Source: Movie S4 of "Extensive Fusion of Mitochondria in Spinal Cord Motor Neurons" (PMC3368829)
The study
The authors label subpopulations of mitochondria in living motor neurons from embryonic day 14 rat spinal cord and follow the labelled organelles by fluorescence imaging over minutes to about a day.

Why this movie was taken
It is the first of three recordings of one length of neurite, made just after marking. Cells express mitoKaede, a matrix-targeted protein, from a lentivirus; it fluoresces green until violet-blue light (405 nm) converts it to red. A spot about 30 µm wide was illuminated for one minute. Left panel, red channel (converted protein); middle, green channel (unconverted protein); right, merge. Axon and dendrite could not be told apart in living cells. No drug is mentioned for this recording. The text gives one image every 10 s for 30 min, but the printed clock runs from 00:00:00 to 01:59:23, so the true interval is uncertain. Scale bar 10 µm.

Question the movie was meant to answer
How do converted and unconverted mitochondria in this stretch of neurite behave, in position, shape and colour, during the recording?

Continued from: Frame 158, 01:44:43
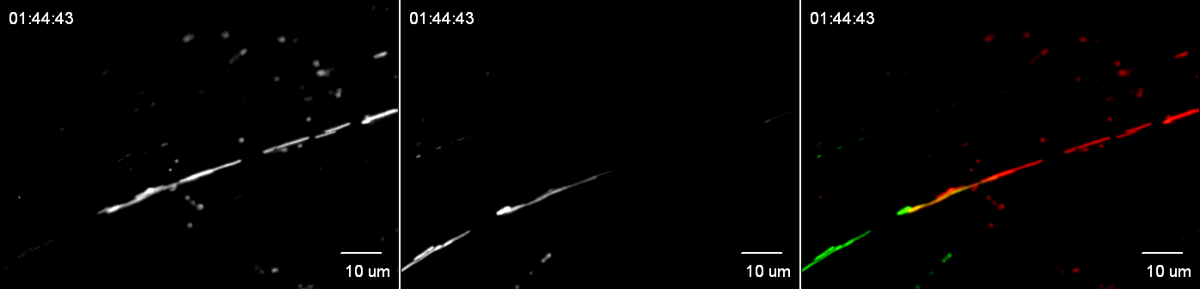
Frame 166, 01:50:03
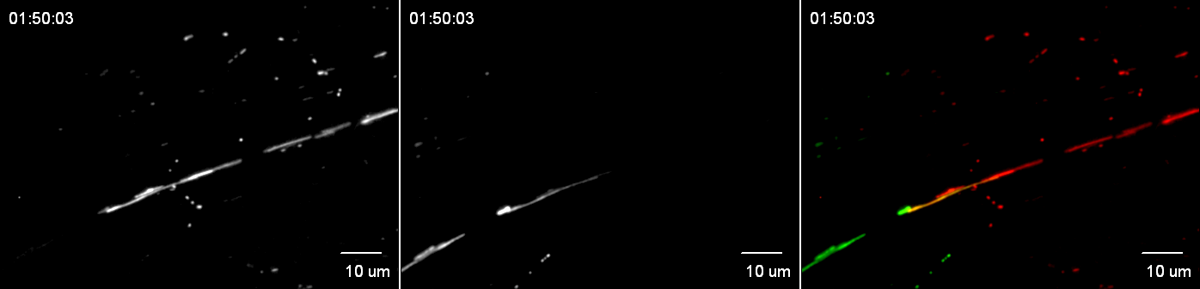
Most mitochondria in the neurite stay docked over these five minutes, and no new long-distance traveller can be followed. In the far converted group, a faint converted projection spans the small gap between the near segment and the next one at 1:47:23, and the gap has reopened by 1:49:23. A slender mitochondrion probably slid out briefly and withdrew; transient contact or fusion cannot be excluded. The end of the unconverted group nearest the boundary body draws back about 1–1.5 µm, tentatively reversing its earlier advance.

The boundary body keeps its unequal tip. The unconverted patch in its tail holds its new, smoother outline until 1:49:23. At 1:50:03 the patch's outer half loses more signal than the tail on either side, so the organelle may be starting to slide toward the body, though the change coincides with a focus shift. By then the long mitochondria look broader and dimmer while those in neighbouring neurites sharpen, which reflects focus, not swelling or protein loss.

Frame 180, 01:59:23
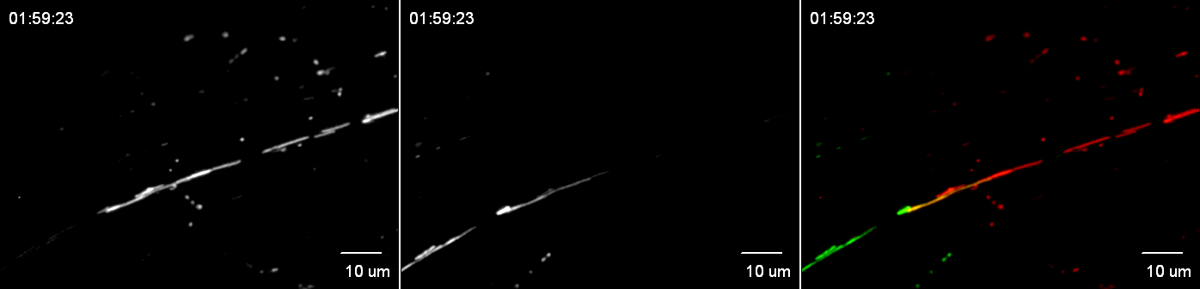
Small mitochondria pass the docked ones in the opposite direction from the earlier convoy. A faint, unconverted mitochondrion emerges from the near end of the far bright body by 1:54:43 and heads toward the boundary body, covering about 10 µm by 1:56:03 and 11 µm more by 1:58:03 (roughly 0.13, then 0.09 µm/s). It then nearly stops at the near segment's end, still compact and unconverted. Transport here is therefore bidirectional. A second unconverted spot stays at the far body.

The unconverted patch in the boundary body's tail slides back toward the body: its old place is dim from 1:51, a bulge reaches the tail's inner end by 1:54:03, then fades into the bright end. The tail's earlier smoothing thus probably owed more to a moving organelle than to lasting fusion.

A faint converted mitochondrion crosses from the boundary body's side to the unconverted group, moving about 8–9 µm between 1:56:03 and 1:58:03, then slows. It carries no detectable unconverted protein in the gap. The group's thin end extends about 2–3 µm toward the body, probably by sliding or stretching.

The long mitochondria and the body's unequal tip persist to the end. Traffic is evident, but matrix fusion remains unproven; exchange between like-marked organelles would be missed.

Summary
In this neurite, long mitochondria stay docked while smaller or slenderer ones move past them in both directions. This fits anchoring combined with motor transport along microtubules, although neither tethers nor motors are visible. The converted stretch, the mixed boundary body and a wholly unconverted group are distinct at 0:00:00 and remain recognisable at 1:59:23. A slender, mostly unconverted mitochondrion moves about 17 µm out through the converted stretch by 9:23, returns to the boundary body by 38:27 and crosses to the unconverted group at 43:23. Probably the same organelle comes back by 1:06:43, enters the tail and moves outward again by 1:18:03. A mitochondrion carrying both forms enters from the edge of view at 40:03 and runs from 49:07 to the boundary body's tail by 56:43; a converted one then leaves the tip and passes the unconverted group by 1:06:43. Three small unconverted mitochondria file from the unconverted group to the far edge between 1:26:03 and 1:39:07, and another travels the opposite way by 1:58:03. Focus shifts explain most apparent swelling and shrinkage. Speeds, mostly 0.05–0.2 µm/s, depend on the uncertain clock: a 30-minute recording would make them about four times faster on average.

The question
The movie answers the question partly. Position is clearest: long mitochondria stay largely in place, while small ones travel, pause and reverse, some over tens of µm. Shape mostly persists; thin ends, detachments and gaps appear, but sliding explains these as well as fission or fusion. Two reversible changes do occur: the slender mitochondrion compacts at 14:03, and a docked one condenses into two rounded bodies at 1:43:23 and recovers by the next image. As for colour, the unconverted group gains no lasting converted protein, the boundary tip stays largely unconverted, and most travellers keep their state. In the authors' fusion recording (Movie S3), a compact unconverted mitochondrion spreads along its converted partner within minutes and the signal stays spread; nothing here clearly matches that. The tail's smoothing at 1:38:43 is probably a moving organelle, since the patch slides back toward the body by 1:54:03. The best candidate for exchange is at 56:43 to 59:23, when the traveller's unconverted signal is lost at the tail, but a swap of stacked organelles would look the same. Like-marked partners limit the test.

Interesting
Unlabelled gaps are crossed repeatedly, and the cohorts exchange members without visibly sharing matrix. Around 1:01:23 to 1:02:43, a converted mitochondrion and an unconverted one pass in opposite directions at the unconverted group. I am fairly sure of the crossings, less so of identities through overlaps. Faster imaging with axonal, dendritic and microtubule-polarity markers would test direction and motor use.

Some mitochondria repeatedly go out and return: the slender one makes a round trip on each side of the boundary body, and a converted one shuttles twice in the far group. Competing motors or elastic tethers could cause this. I am moderately sure of the reversals, but the cause is a guess. Inhibiting dynein or removing syntaphilin, an axonal anchor, should change them.

When the traveller carrying both forms reaches the tail, a patch of both forms remains there and a purely converted mitochondrion leaves beyond. Docking with displacement of a neighbour, or a brief fusion and fission, would fit; my confidence in fusion is low. Super-resolution imaging with an outer-membrane marker, single-organelle conversion and mitofusin or OPA1 knockdown would distinguish these.

